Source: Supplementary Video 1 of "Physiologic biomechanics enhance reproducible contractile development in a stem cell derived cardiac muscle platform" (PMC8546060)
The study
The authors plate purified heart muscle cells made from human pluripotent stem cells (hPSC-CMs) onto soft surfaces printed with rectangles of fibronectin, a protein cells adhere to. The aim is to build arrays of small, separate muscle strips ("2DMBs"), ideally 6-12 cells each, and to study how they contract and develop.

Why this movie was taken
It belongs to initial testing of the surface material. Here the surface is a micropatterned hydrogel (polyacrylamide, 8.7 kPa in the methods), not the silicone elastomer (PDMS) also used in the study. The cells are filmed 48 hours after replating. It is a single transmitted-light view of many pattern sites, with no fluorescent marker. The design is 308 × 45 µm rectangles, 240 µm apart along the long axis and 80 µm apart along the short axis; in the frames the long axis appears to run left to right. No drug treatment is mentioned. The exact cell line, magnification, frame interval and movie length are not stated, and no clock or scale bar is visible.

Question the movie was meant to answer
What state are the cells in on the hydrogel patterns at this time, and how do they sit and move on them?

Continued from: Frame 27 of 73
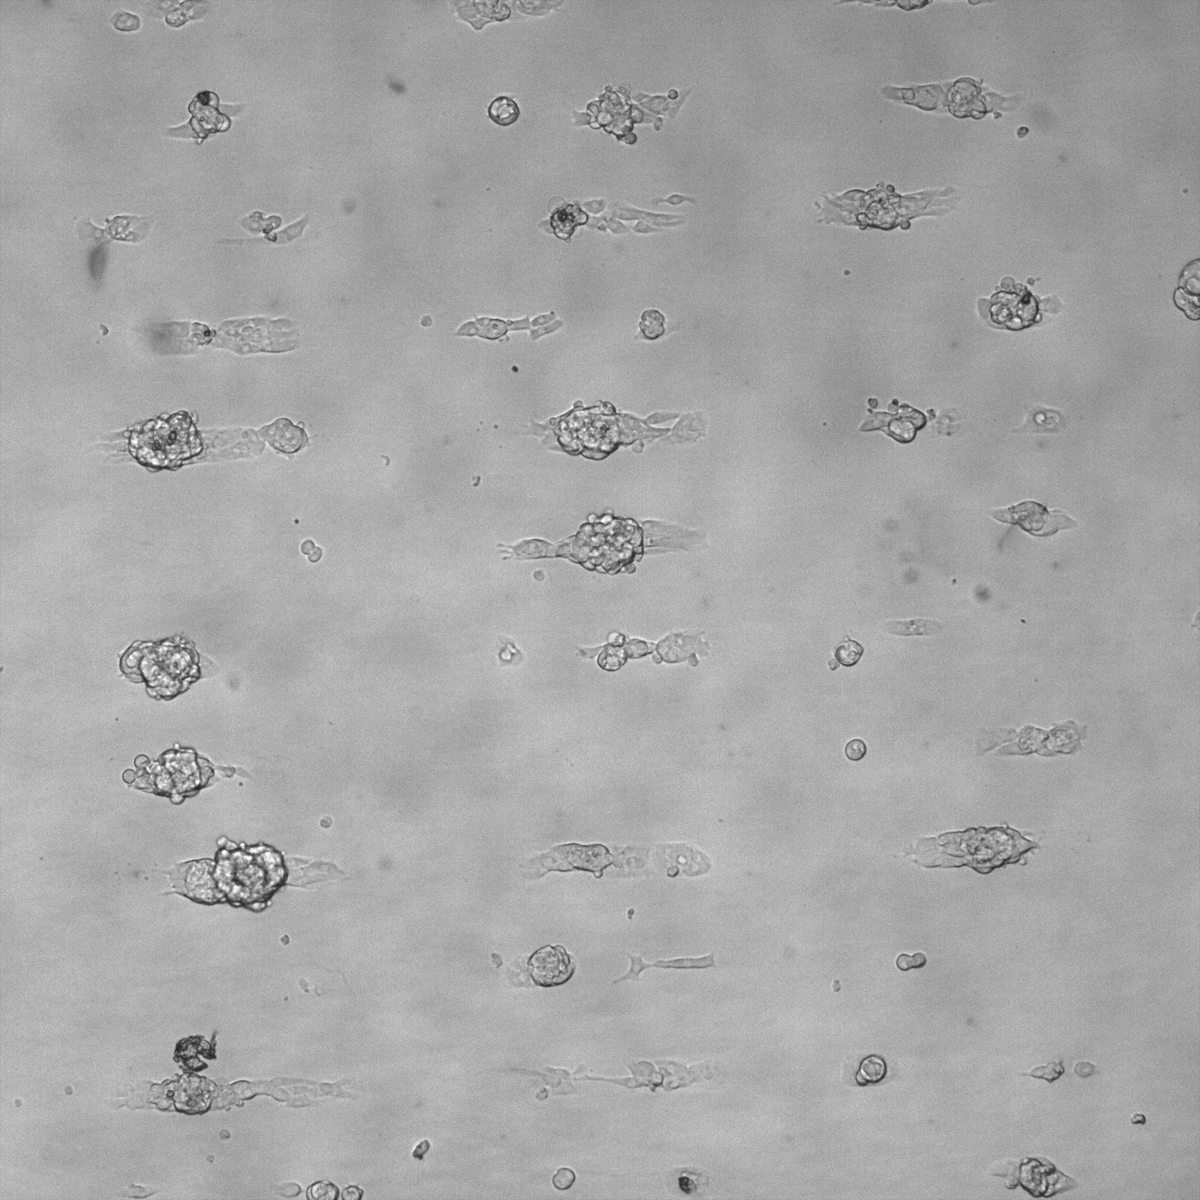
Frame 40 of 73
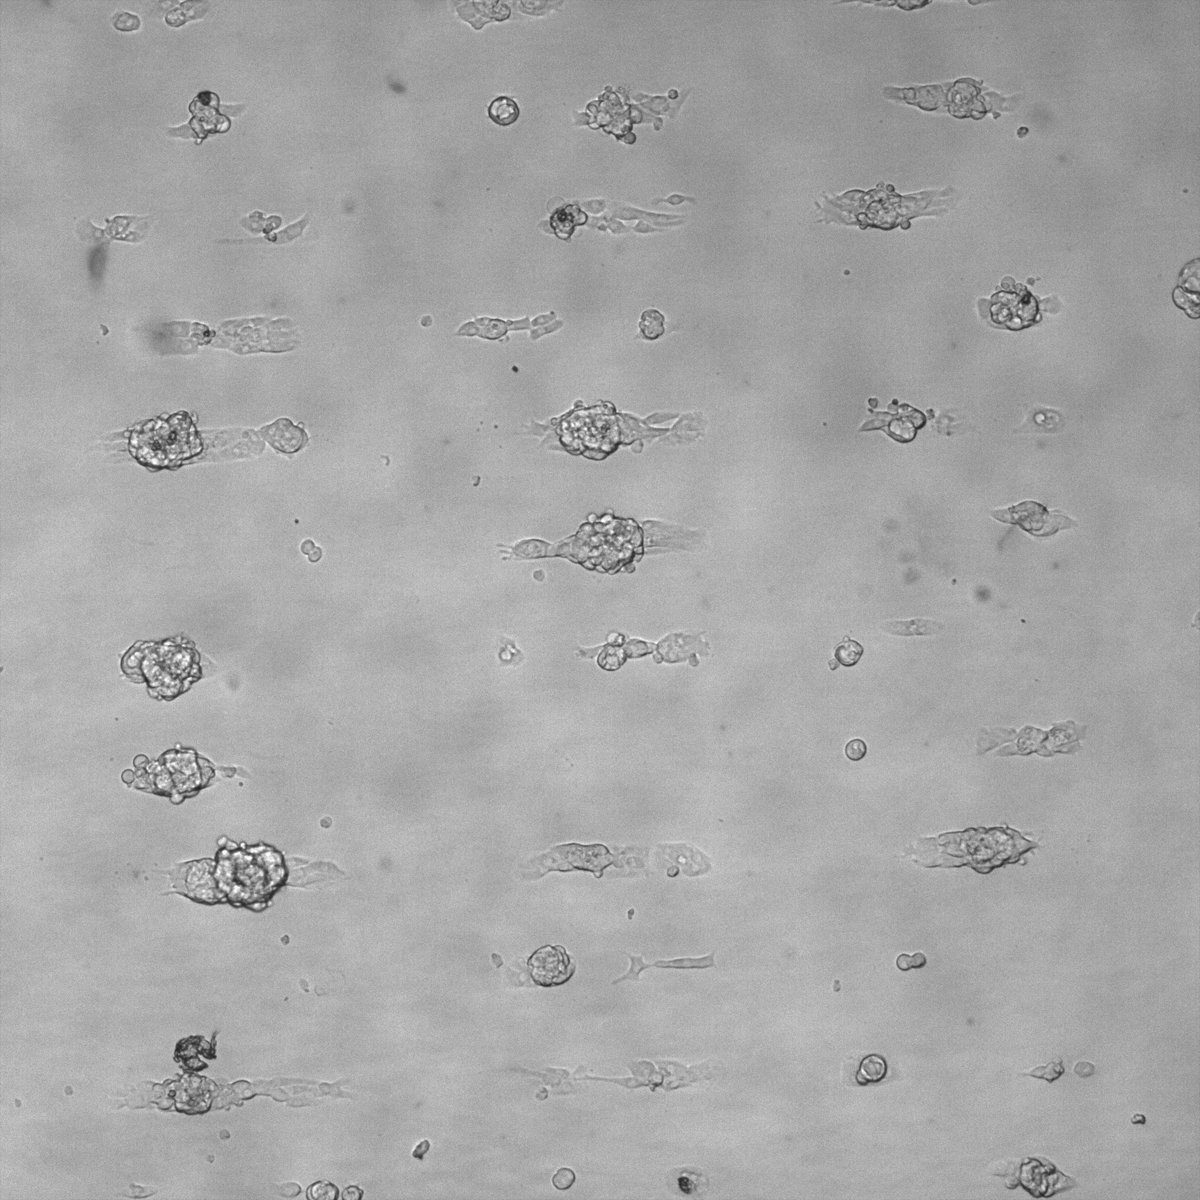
The largest left-column aggregate delivers its second long contraction, from about frame 28 to 40. Its flattened ends close by about 3 µm over some 190 µm, about 1.5%, and stay shortened for roughly ten frames, about twice as long as at most sites. A contraction that long could reflect slower calcium removal, a longer action potential or cells within the clump shortening slightly out of step; the movie cannot separate these.

The mid-field aggregate with trailing cells repeats its earlier beat with the same size and shape, about 23 frames after the first, and returns toward the same resting length. By frame 40 the aggregate with almost no flanking cells is near its next peak. The bridged pair and the fingered mid-field cluster are at rest. Repeated, equal strokes from an unchanged resting position show regular pacing and adhesions that hold for now. The thick shape of these groups still keeps most of the fibronectin rectangle uncovered.

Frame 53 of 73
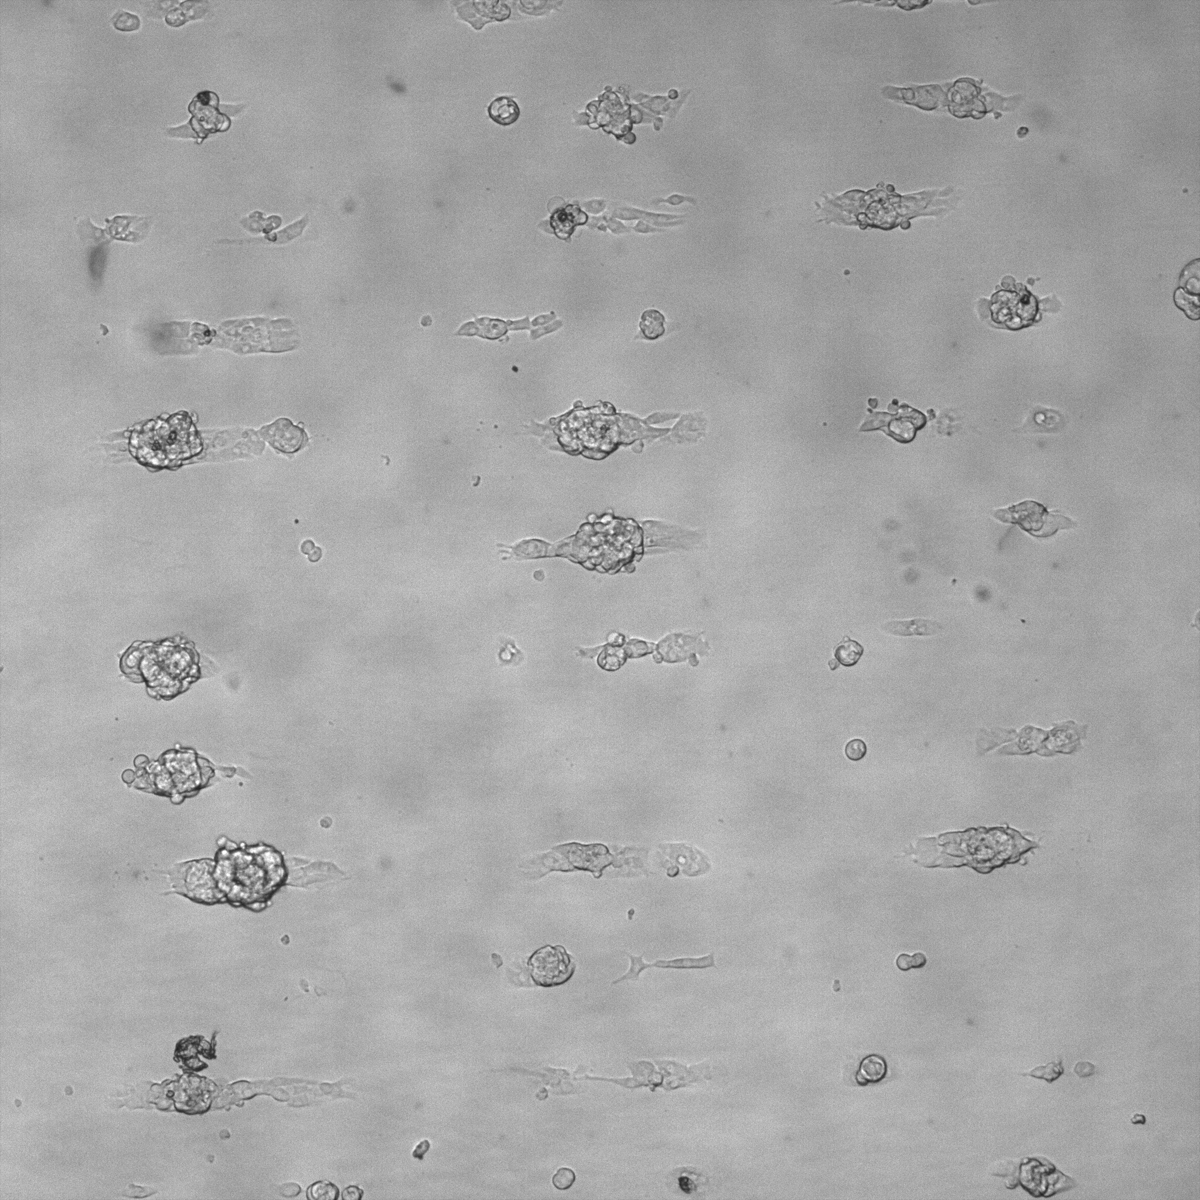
The beats repeat in another order because each site keeps its own interval. After frame 40 the aggregate with almost no flanking cells swings back by about 1.4 µm. The bridged pair closes again by about 2.3 µm from frame 43, about 24 frames after its previous beat, and the mid-field cluster with its fingered cell follows at frame 44, about 23 frames after its own. Both have relaxed by frame 53.

Three different groups are contracted at frame 53: the flattened strip low in the middle column, the lobed right-column aggregate that carries a dark cell, and the small, thin group below it, whose ends draw in by about half a micrometre or more. The round cell beside the uppermost middle-column cluster is shortened again, about 30 frames after its last contraction. Thin strips, clumps and a single round cell are therefore all contractile. Every group returns to the same resting place between beats, so this pulling produces no visible slippage.

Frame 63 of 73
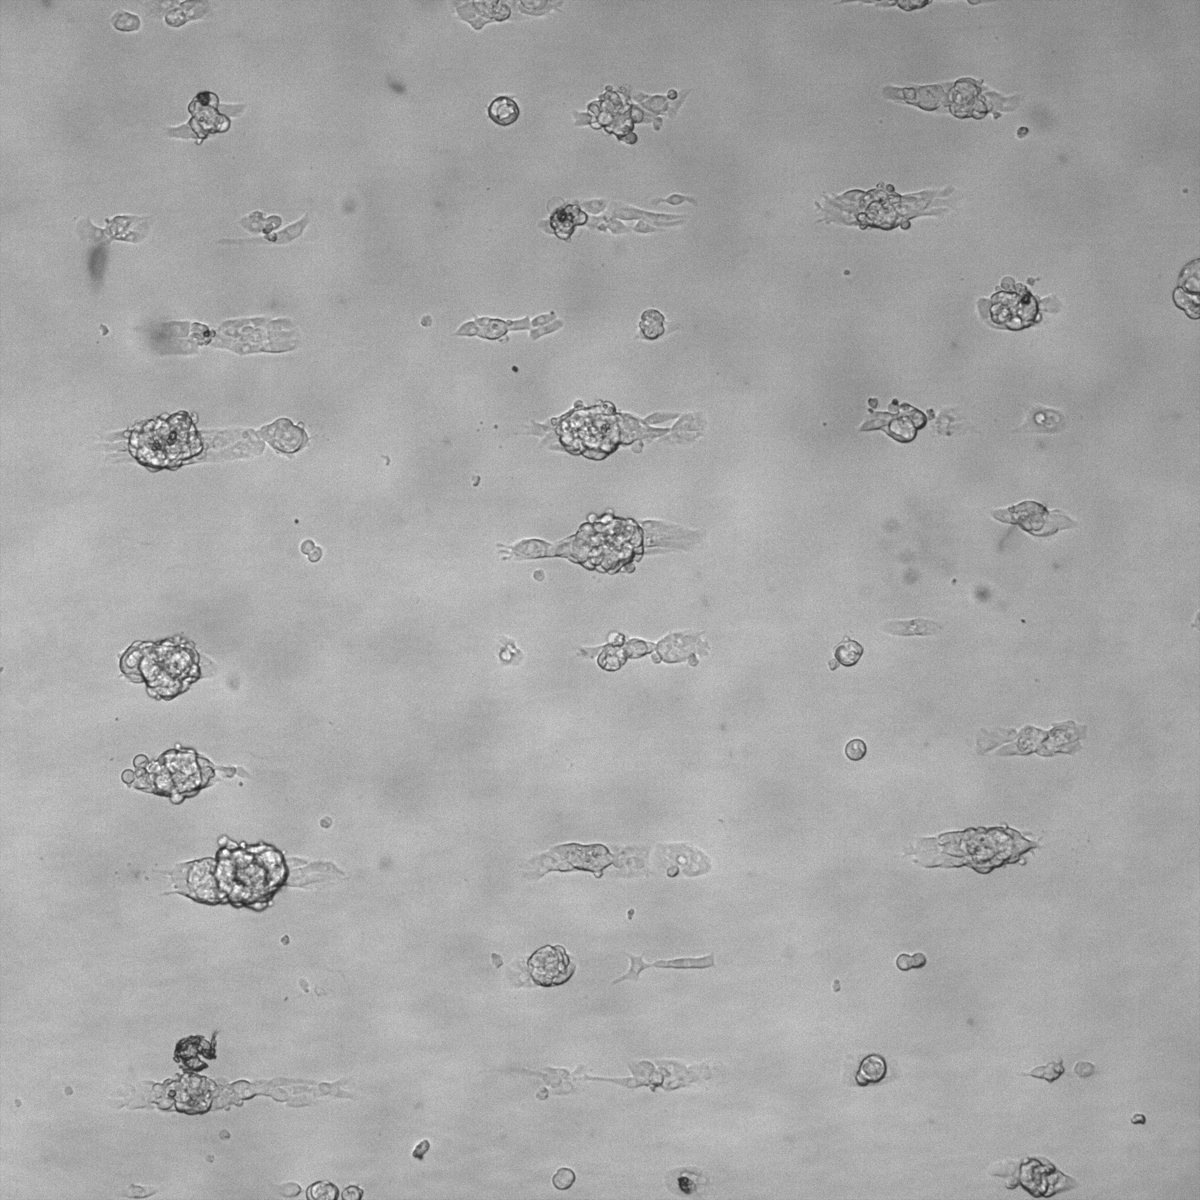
The contracted sites have changed again. The small, thin group in the right column has regained its length and the lobed aggregate with the dark cell has relaxed, so their muscle recoiled after a beat rather than losing its grip. The largest left-column aggregate is in its third contraction, with the lobe beside it drawn in by about 2.5 µm, some 27 frames after the previous one began.

The uppermost complete middle-column cluster is at the height of its fourth beat, with its core moving about 1.6 µm and its opposite flank 0.9 µm toward each other, as in its first. The mid-field aggregate with trailing cells has shortened for a third time and is relaxing. The low left-column cluster beneath the dark debris is shortening, and the thin tail of cells joined to it moves in step, while the debris scarcely moves. Force thus passes along joined cells in the rectangle's long direction. Attachment and resting shape remain unchanged.

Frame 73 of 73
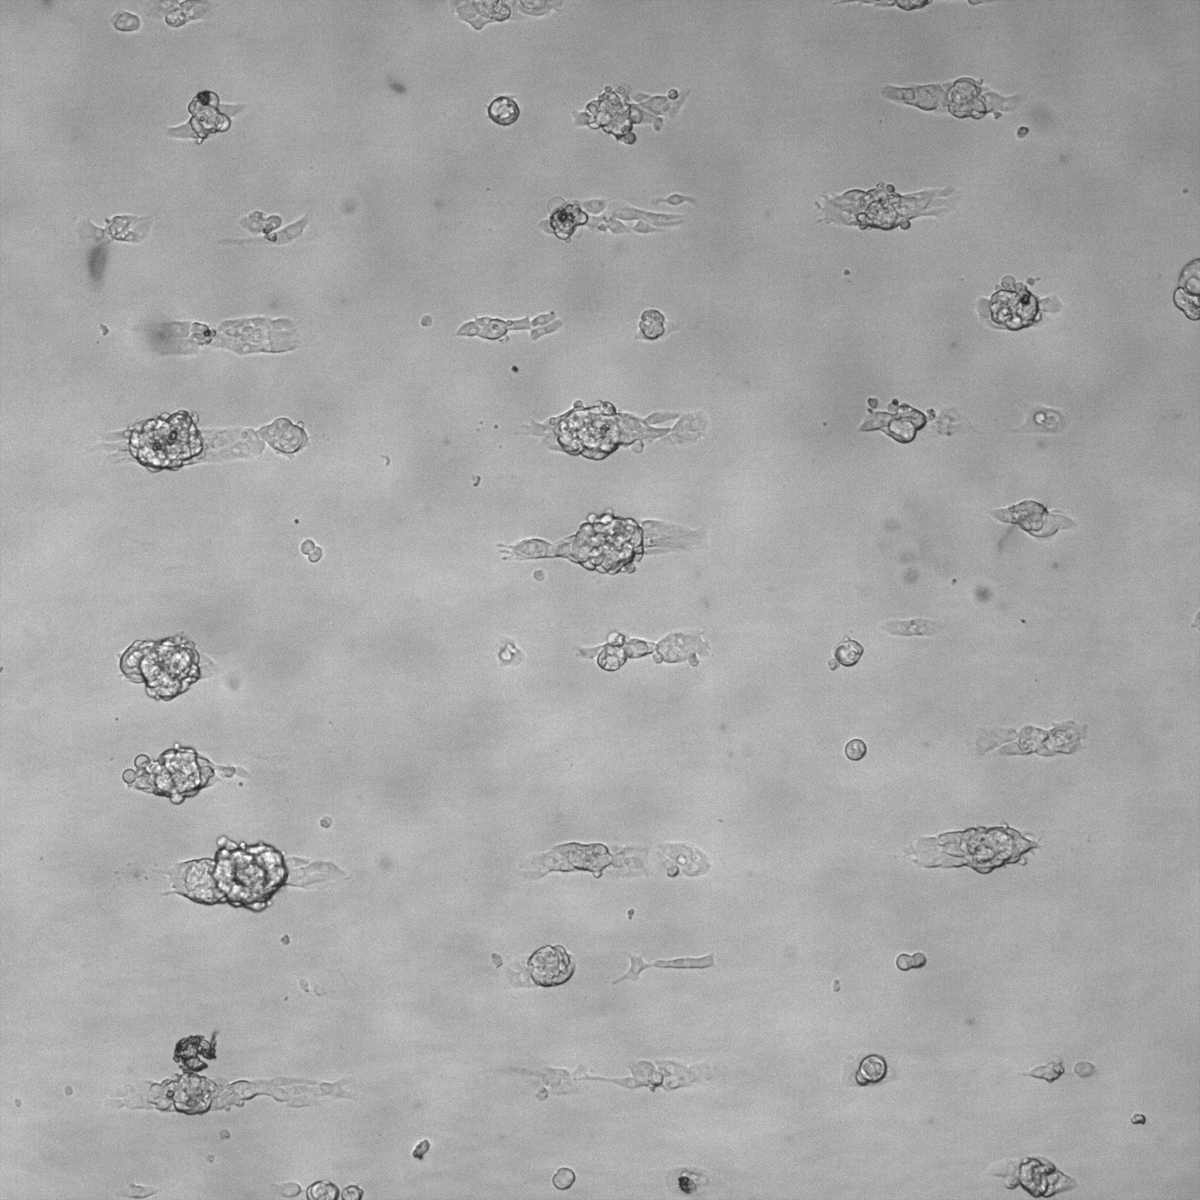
The muscle ends the movie still beating and still holding its ground. Since frame 63 the largest left-column aggregate has relaxed, the aggregate with almost no flanking cells has beaten and returned most of the way, and the bridged pair has contracted and is halfway through recoil. At the last frame the lobed right-column aggregate with a dark cell, the small thin group below it and the flattened strip low in the middle column are contracted, while the uppermost middle-column cluster is at rest.

Most sites have now beaten three or four times, at intervals of about 18 to 30 frames that differ from site to site but hardly vary within one. Better-anchored groups shorten by about 1.3 to 2.5% along the rectangle. Their resting positions agree between the first and last thirds of the movie to within about 0.05 µm. At 48 hours, then, the cells are viable, contractile and independently paced, but they sit as clumps, partial strips and single round cells. What they lack is a well-spread strip to contract.

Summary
Human stem cell-derived heart muscle cells sit on the printed fibronectin as thick clumps with a few flattened flanking cells, as thin partial strips, or as isolated round cells; some rectangles are empty. Through frame 73 none spreads, detaches, migrates or merges, and resting positions agree between early and late frames to within about 0.05 µm.

On a faster scale, nearly all these groups beat. Each of 32 separate sites measured, from large aggregates to single round cells, contracts two to four times, at its own steady interval of about 18 to 30 frames. A typical contraction lasts about six frames, with fast shortening and slower recoil. The movement runs mainly along the rectangle: in the better-anchored groups the ends close by about 2.4 to 3.5 µm, or 1.3 to 2.5% of their length. Joined cells beat in the same frame; separate sites do not. With no clock, no rate can be read. If these cells beat near the 0.8 per second reported for single iPSC-derived cardiomyocytes (PMC3356329), the movie would last roughly four seconds.

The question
The movie answers it well. At 48 hours the pattern confines the cells, and they are alive and contractile, but few sites carry continuous, even strips. They move by small, elastic, independent beats around fixed resting places, as at frames 12 to 18 in the mid-field aggregate with trailing cells and frames 28 to 40 in the largest left-column aggregate.

The authors' description says that cells first assemble on the hydrogel and then delaminate as contractile force grows over 48 hours. The clumps fit that account, but no cell is seen peeling off, so the movie shows the outcome rather than the process. In the paper's Supplementary Video 2, on PDMS, most rectangles are filled by flat strips that shorten by roughly 2 to 5%, about twice the value for groups here. Culture age there is not stated, so the comparison is suggestive. Cell adhesion is a recognised difficulty on polyacrylamide (PMC10298477).

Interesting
First, each island keeps its own pace while joined cells beat as one; the bridged left-column pair starts within a single frame. Confidence is high for the timing, but whether the rounded neighbour fires or is partly tugged is open. Calcium imaging, and cutting or uncoupling the bridge, would tell.

Second, the aggregate with almost no flanking cells swings about 1.4 µm largely as a unit, whereas groups with a flattened cell at each end shorten between them. Poor anchorage probably lets clumps move without pulling much on the gel; confidence is moderate. Traction microscopy and vinculin staining would test it.

Third, the largest left-column aggregate stays contracted about twice as long as most sites. Slow calcium removal, a long action potential or cells out of step could explain it; confidence in the cause is low. Voltage and calcium dyes would separate these.

